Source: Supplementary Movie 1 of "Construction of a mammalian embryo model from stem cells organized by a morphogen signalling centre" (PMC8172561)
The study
The authors make "embryoids" from mouse embryonic stem cells (ESC). On day 3 an untreated aggregate (100 cells at the start) is placed against a smaller one (50 cells) treated with BMP4 so that it expresses WNT3 and NODAL, and the two merge. The embryoids are then grown in plain N2B27 medium and examined for germ layers and tissues.

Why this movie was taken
It belongs to the part of the study on the endoderm. One living day 6 (D6) embryoid was held in an agarose well at 37 °C, 5% CO2, and imaged every 20 min for 16 h, with 14 optical sections of 10 µm each (20X/0.40 dry objective). The image is greyscale and looks like transmitted light; no fluorescent marker is mentioned. The ESC line and the embryoid's orientation are not stated. The first and last frames show one image on a black canvas, with no clock, scale bar or labels. The file has about 97 distinct frames, more than one per 20 min over 16 h, so the time per frame is unsure, as is how the optical sections were used.

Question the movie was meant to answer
How, if at all, does the inside of an embryoid change over these hours?

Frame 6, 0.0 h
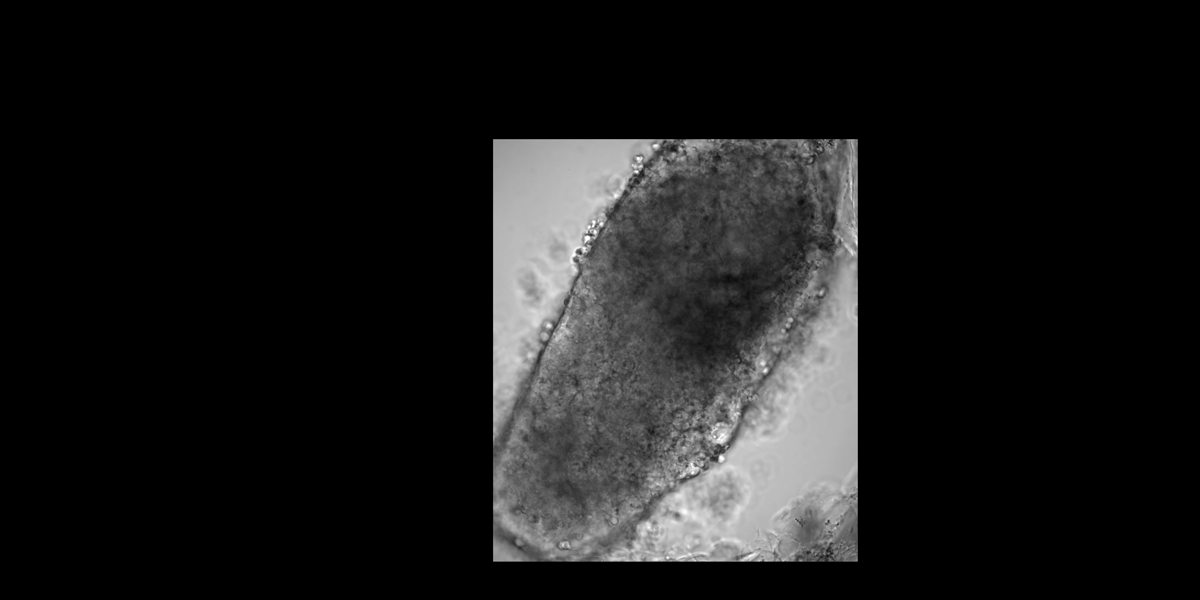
This embryoid is a mass of mouse embryonic stem cell descendants patterned by a built-in organiser. The BMP4-treated aggregate makes WNT3 and NODAL, which signal into its untreated neighbour. In the mouse embryo, graded Nodal and Wnt signalling drives epiblast cells through gastrulation; high Nodal favours definitive endoderm, whose cells join an epithelial sheet that later folds into the gut tube. The movie asks whether cells inside a day 6 embryoid reorganise in a comparable way, for example by forming an epithelium, cavity or tube.

The tissue has already elongated, so it has left the rounded form of the starting aggregates. Its cells are packed into a continuous body with a smooth, sharp edge along much of both flanks, consistent with a cohesive, perhaps epithelial, surface layer. One half transmits much less light, meaning thicker or denser tissue there, but density alone cannot identify a germ layer or the signalling end. Along one flank the tissue is looser and clearer, with a small bright, rounded inclusion that could be a fluid pocket or a group of dying cells. Round, refractile cells clinging to the surface are probably shed or dying. No interior tube or large cavity can be made out yet.

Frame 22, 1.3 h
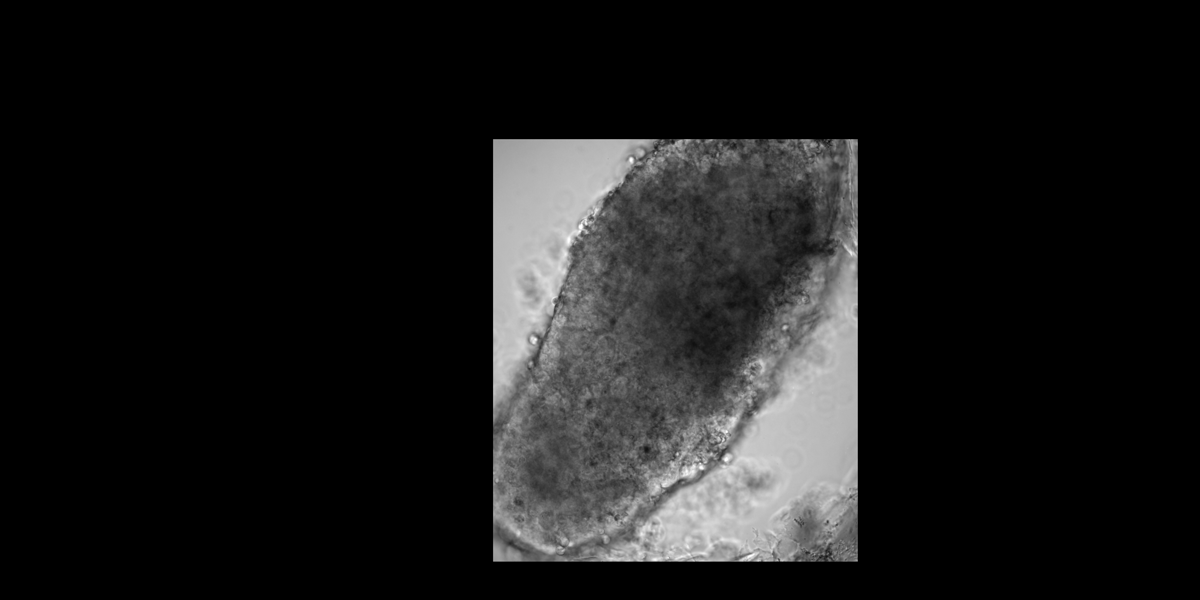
The embryoid is adjusting its shape gradually, with no sign yet of an interior tube or lumen. Over this interval, the flank opposite the looser tissue bulges slightly outward, and its upper margin now reaches the refractile cells clinging there. Continued proliferation, cell rearrangement or relaxation of surface tension could each push the edge out, though a small roll or change of focal plane could contribute.

Along the other flank, a paler rim now separates the dense core from the margin over a longer stretch. This suggests thinner or looser tissue there, but does not show that two cell layers have sorted apart. The small bright inclusion becomes granular and is no longer distinct after about half an hour, so it was not an expanding lumen; a small pocket may have collapsed, or dying cells may have dispersed or left focus. Rounded cells come and go along this surface, consistent with local shedding while the main body stays cohesive.

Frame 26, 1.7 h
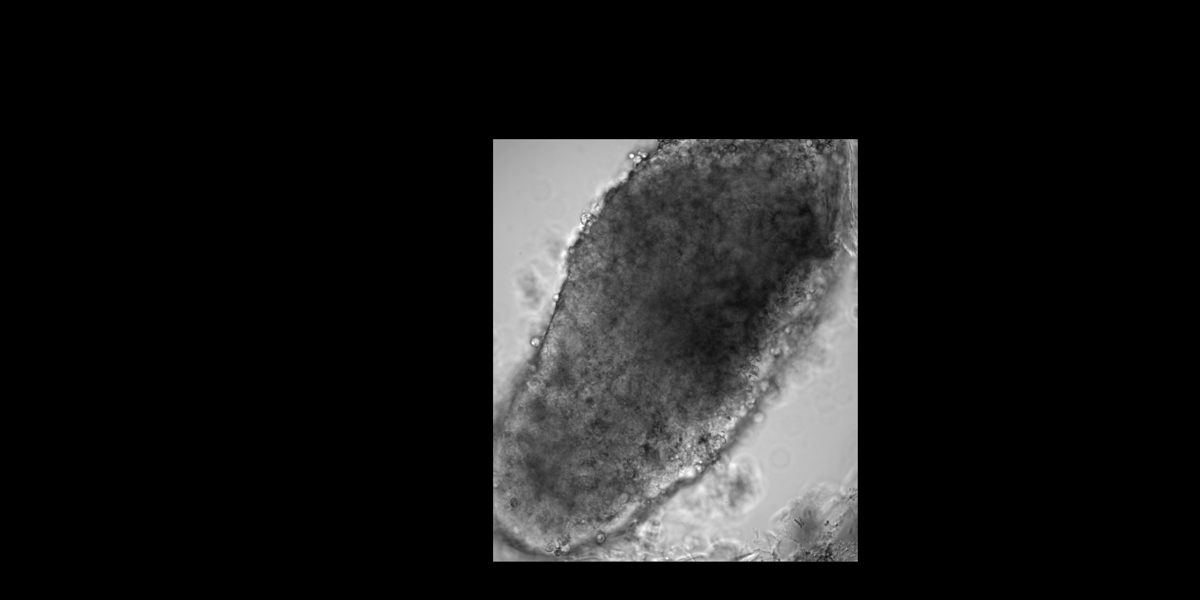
The embryoid's main body holds its form over these roughly 20 minutes, and its interior still shows no tube or lumen. The activity is at the looser flank, where cells remain rounded and granular beneath the margin while the dense core beside them stays compact. This suggests weaker cohesion or local cell death there, although transmitted light cannot separate dying cells from rounded, dividing ones. The refractile cell perched on this margin is lost from view and another appears farther along, so cells are probably being shed or moving on the surface.

Just outside this flank, a blurred cell cluster draws closer to the embryoid and takes on a rounder outline, while the material at the well edge stays fixed, so stage drift is not the cause. Adhesion among its cells could round it up, but a loose clump rolling or settling would look similar. The pale rim persists, still without a clear boundary between two tissue layers.

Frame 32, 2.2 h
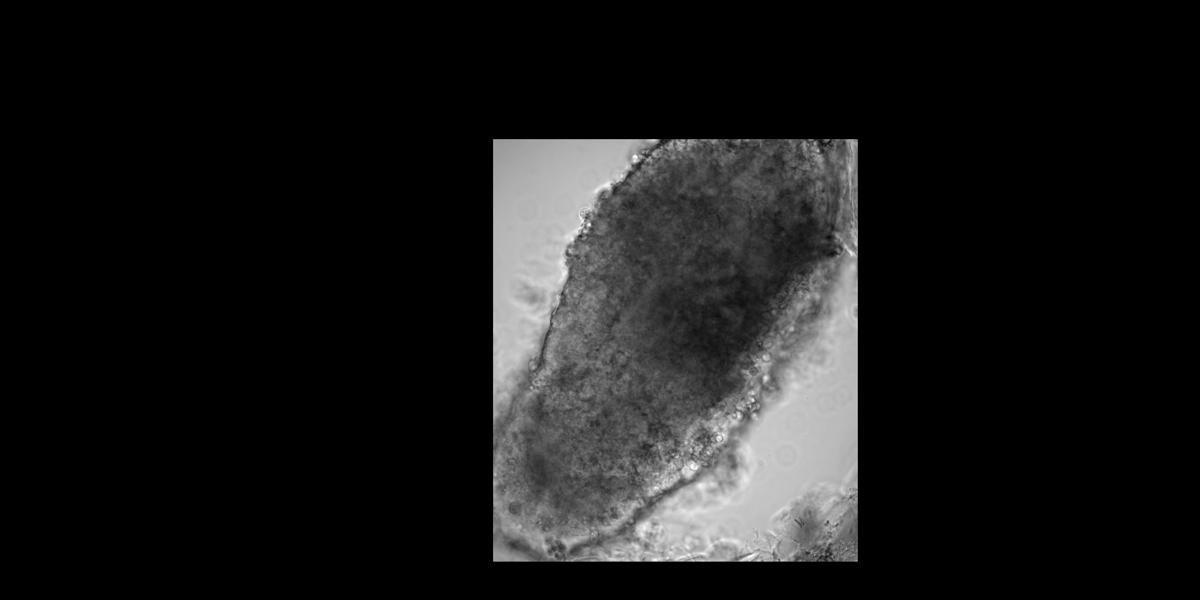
The embryoid keeps its overall form, with no lumen or tube resolved inside; the change is at its surface. In the looser flank, more rounded, refractile cells come into view within the pale rim and bunch at its margin while the dense core beside them stays compact. Continued loosening or cell death would explain this, though a focal shift could also reveal cells already there.

The blurred cluster outside slides steadily along this flank and now presses against or overlaps it. Its outline is less round than before, which weakens my suggestion that adhesion was rounding it up; passive drift, or being carried on a shifting surface, seems as likely.

On the opposite flank, a perched cell creeps along the margin toward the free end, so not every missing surface cell need have been shed. The edge there becomes slightly lumpier. At the well wall, the dense tissue extends a short, blunt tip, which may be growth, traction on the wall or slight rotation.

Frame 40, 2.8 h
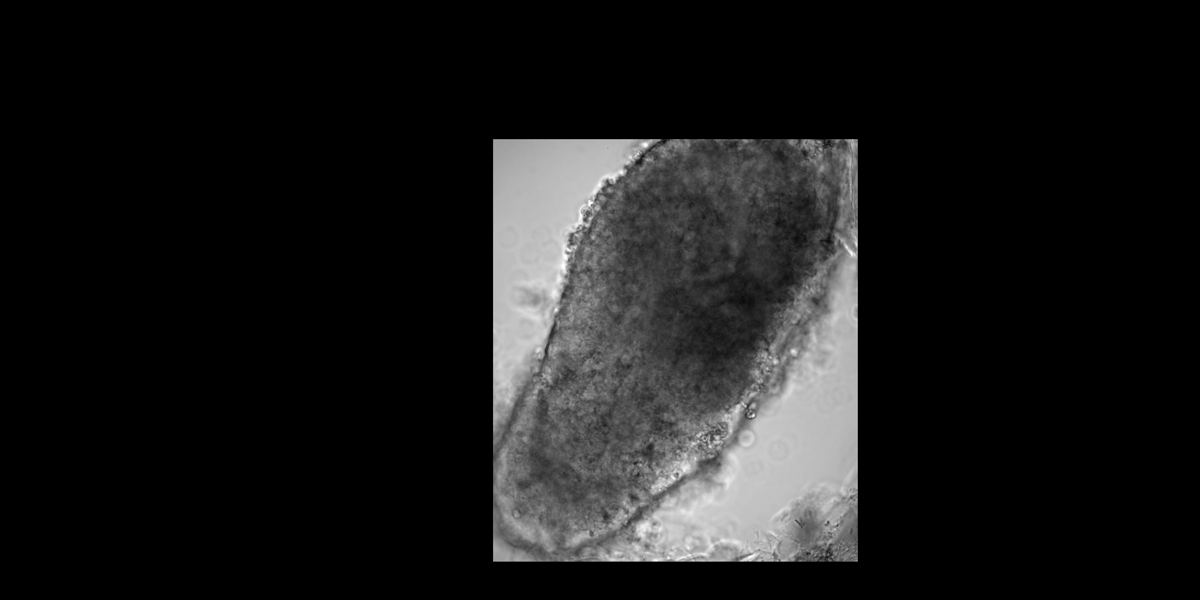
The embryoid is still changing mainly at its surface, and part of this may be a slow roll. In the looser flank, granular cells gather into a tighter patch that shifts outward and slightly toward the well wall, while the blurred cluster, at another depth, slips inward until much of it is hidden behind the margin. Opposite movements at different depths fit rotation about the long axis, though tissue flow or fusion of the cluster is possible. A pair of rounded cells now sits just outside this margin, consistent with continued shedding.

On the opposite flank, small refractile cells form a more continuous beaded row over the cohesive tissue, from extrusion or from cells turning into view. A pale rim also outlines the free end more clearly, without proving a separate layer.

The blunt tip at the well wall has become less distinct, weakening the growth explanation. Inside the dense half, a faint paler streak appears late, too indistinct to call a lumen.

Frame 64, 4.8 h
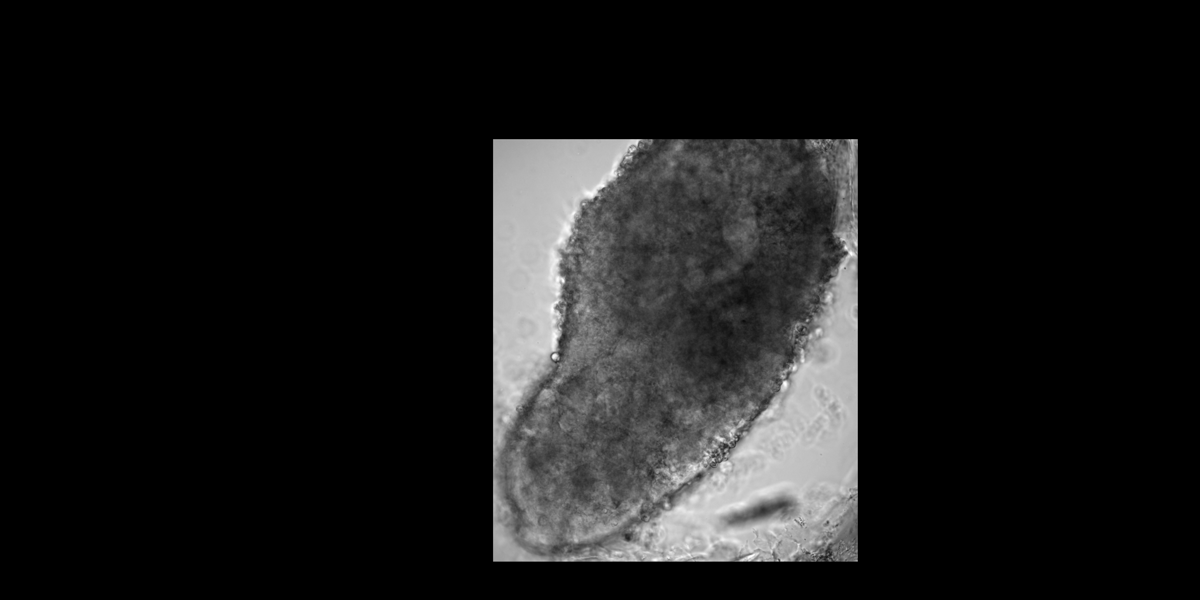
The embryoid now shows its first good candidate for an internal cavity. In the dense half, the faint streak seen earlier widens steadily into a pale oval with a fairly distinct edge, most clearly after about 3.8 h. Fluid accumulating between cells that have polarised around a shared apical surface would open a lumen this way. Local thinning, or a cavity turning into view, is also possible, and no lining epithelium can be resolved.

The body also acquires a waist: the flank opposite the looser tissue indents progressively from about 2.8 to 4.7 h, setting the smooth-rimmed free end apart from the bulging dense half. Much of this comes from the middle and free end shifting together toward the looser side while the bulge stays almost still. Bending or continued rolling of the whole body would do this, and local contraction or unequal growth may add to it. On the looser flank, compact tissue now reaches nearer the margin and the pale rim shortens, while rounded cells gather into a surface row, so that looseness was partly a matter of viewing angle or was temporary. The blunt tip at the well wall returns, consistent with renewed contact or traction there.

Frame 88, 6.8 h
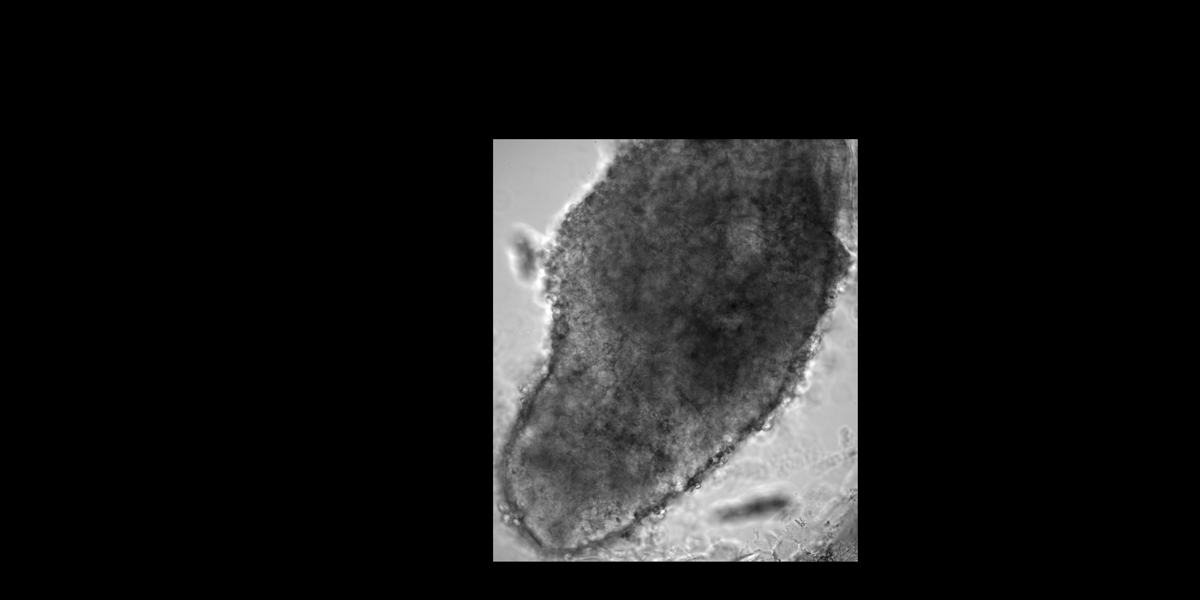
The embryoid keeps its candidate cavity without inflating it. In the dense half, the pale oval rounds up by about 5.5-5.8 h and then stays nearly the same size and about half again as bright as the tissue around it through 6.8 h. A stable space would look like this, but a steadily inflating lumen is not supported. Its interior becomes more granular and is crossed by faint lines, as if cells lie above, below or within it. No lining epithelium is resolved, so my earlier reading as a lumen remains unproven.

The bulging flank pushes outward, and its rounded surface cells give way after about 6.2 h to a broader granular margin. Around the same time, faint out-of-focus streaks begin to project beyond this margin at right angles to it. Surface cells loosening and starting to crawl outward could produce both, though the streaks are too faint here to identify. The blurred clump beside this flank at 6.8 h is absent at 6.7 h, so it probably drifted in and is not evidence of shedding. The opposite margin becomes a more continuous edge as its granular patch disperses, while the waist persists. The tip at the well wall sharpens into a wedge, favouring adhesion and traction there.

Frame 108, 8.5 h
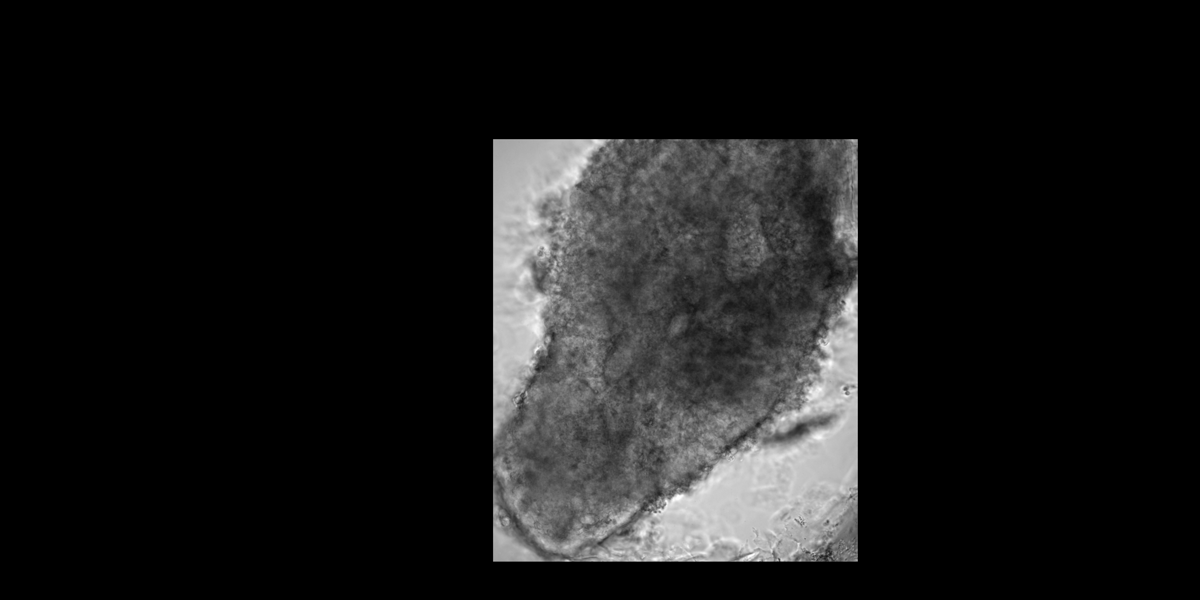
The embryoid begins to spread: cells appear to leave its surface and move out around it. Out-of-focus streaks, faint before, now fan out at right angles to the bulging flank and then to the looser flank near the well wall. From about 7.7 h they reach progressively farther from the body, while the margin turns ragged and the visible tissue covers more of the field. Cells migrating outward at another depth, perhaps over the well floor, would form such a fringe. Loose matrix or debris could look similar, though neither would readily advance on two sides. In the mouse embryo, nascent mesoderm cells likewise extend protrusions as they migrate (PMC6450669), but nothing here identifies the cell type.

Inside, the pale oval in the dense half grows by nearly half from 6.8 h and becomes longer and straighter-sided by 8.5 h. Accumulating fluid or rearranging walls could enlarge it, although its mottled interior also fits tissue thinning as the embryoid spreads. Two smaller pale areas become clearer from about 7.9 h, one mid-body and one near the waist, partly outlined by dark lines. They lie roughly in line with the oval, so they could be separate small lumens or parts of a tube, but no connection or lining is resolved.

The drifting clump meets the bulging margin by about 7.7 h, and the free end pushes outward, through extension or whole-body shift.

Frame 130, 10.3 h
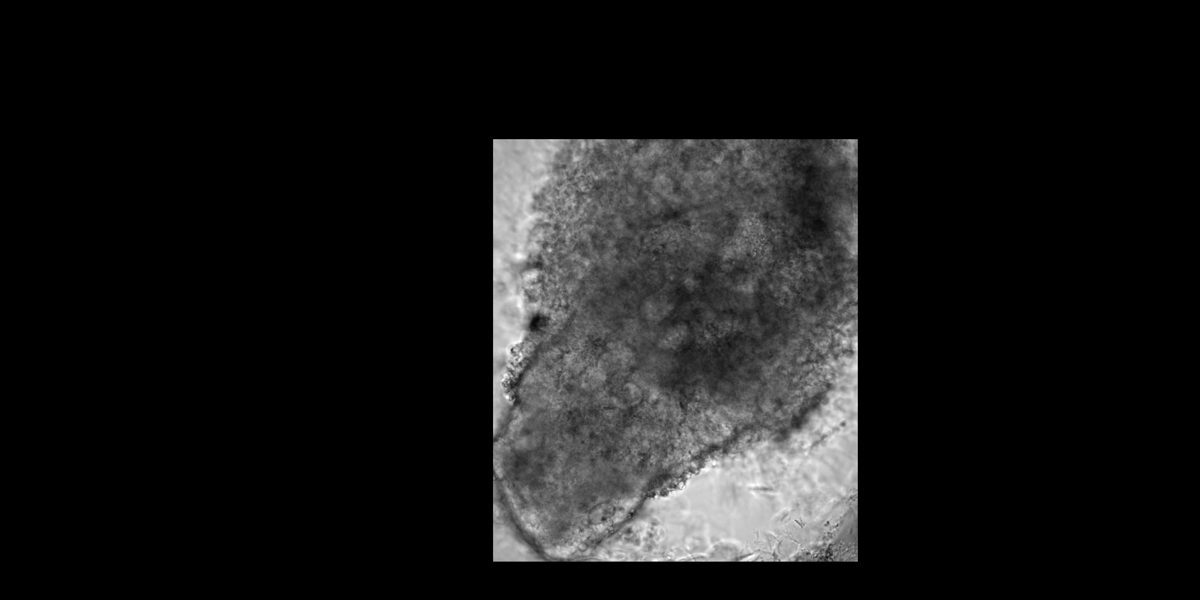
The embryoid keeps spreading, and its tissue broadens along the looser flank near the well wall. The blurred dark strip beside this flank is a loose strand that had been lying free outside; it tumbled as it drifted in just before 8.5 h, so it is probably debris. By about 8.8 h it rests against the margin, and by 9.4 h granular tissue has advanced into the gap and around it. That advance is the biological change: cell spreading or proliferation could drive it, with rolling a possible contributor. Radial streaks now extend far from both flanks and reach distant medium by about 10 h, which strengthens outward migration as the cause. The dense core also lets more light through, as flattening tissue would. The wedge at the well wall is lost within granular tissue, so sustained traction there is not supported.

The large pale oval softens after about 9 h and shrinks to little more than half its outlined area by 10.3 h, through partial closure, change of depth or tissue moving across it. The mid-body pale area persists and rounds up, joined by another beside it and a granular strip, favouring several small spaces or thin regions over one continuous tube. A faint dark line appears above them by 10 h. No lining is resolved. Near the waist, refractile cells bunch into a clump, probably shed or dying, and a drifting dark body arrives beside them.

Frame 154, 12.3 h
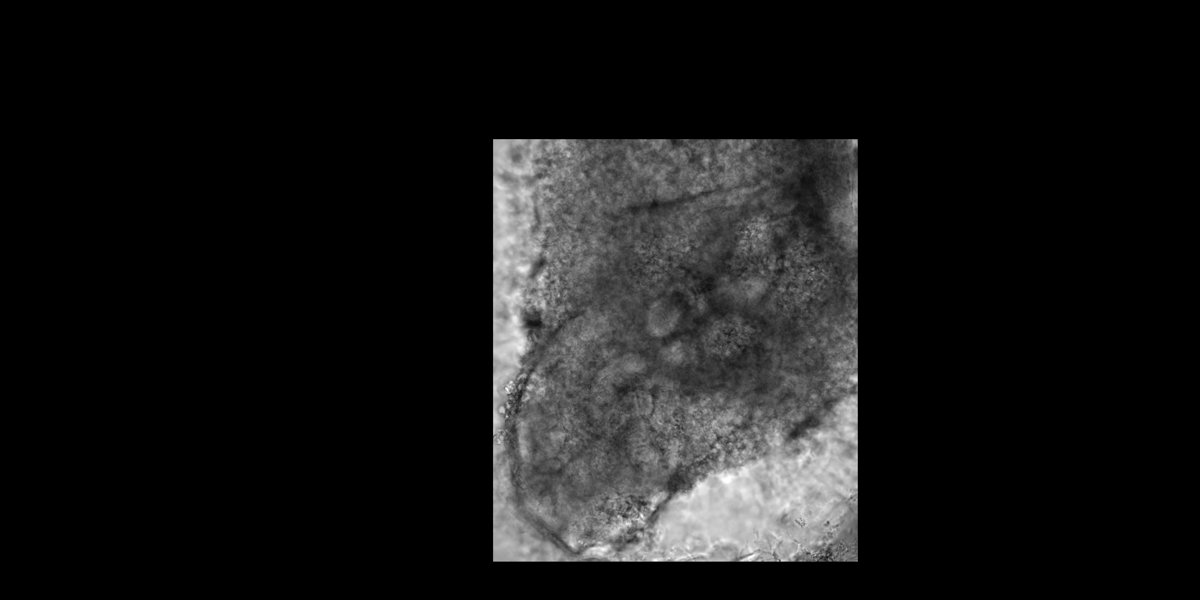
The embryoid's interior now resolves into several rounded compartments, the strongest sign so far of internal spaces. In the dense half, the mid-body pale area gradually enlarges into a sharply edged oval bordered by dense tissue; a smaller pale spot persists beside it, a granular round patch gains definition, and another pale oval emerges toward the free end by 11.7 h. Small fluid-filled lumens or cysts would look like this. Part of the new clarity may come from tissue thinning, because the embryoid is still spreading: the out-of-focus fringe thickens into a mottled layer that fills the medium around most of the body by about 12 h. No lining epithelium is resolved. The large oval regains a curved border around 11.3-11.7 h, so its softening was temporary.

The dark line across the dense half, faint at first, sharpens and lengthens from about 10.7 h. It could be a fold or tissue boundary, although it is straight and thin enough to be a strand lying on the surface. The free end rounds up as its margin draws inward, shifting toward the looser flank, and its rim curves into the body at the waist, consistent with a deepening fold, bending or rolling. The refractile clump there thins to scattered cells, fitting dispersal or shedding. On the opposite flank, granular tissue bulges beside a sharper notch.

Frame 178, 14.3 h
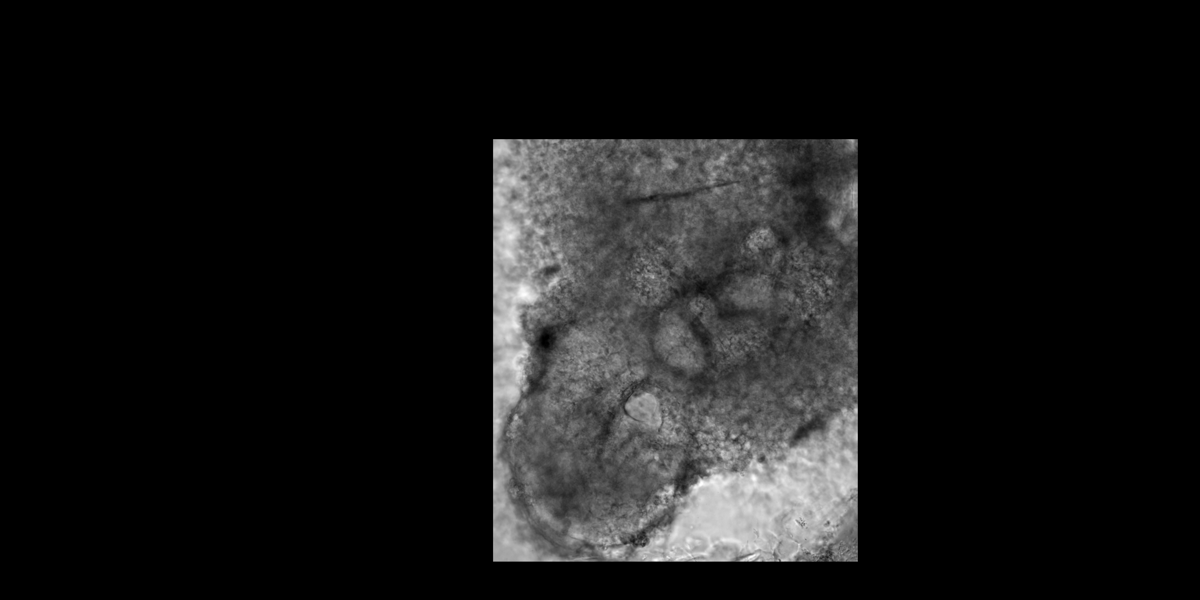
The embryoid's internal spaces are enlarging and joining, the best evidence yet for real lumens. Near the waist, a faint oval brightens and widens steadily from about 12.7 h into a clear pocket with a crisp outline, as expected if fluid is pumped in and pushes surrounding cells aside. A dark curved band lengthens along one side from about 13 h, perhaps a compressed wall or fold.

In mid-body, the sharp oval and its smaller neighbour draw together, touch by 13.7 h and form one larger compartment by 14 h. Lumens can fuse this way when the cells between them rearrange, though a faint line still crosses the space, so a partition may remain or the two may overlap in depth. This makes my preference for separate spaces less secure, but no continuous tube appears.

The pale oval nearby lengthens until 13.3 h, then fades, through closure or loss of focus. Meanwhile the waist deepens and the free end rounds into a lobe, consistent with folding or rolling.

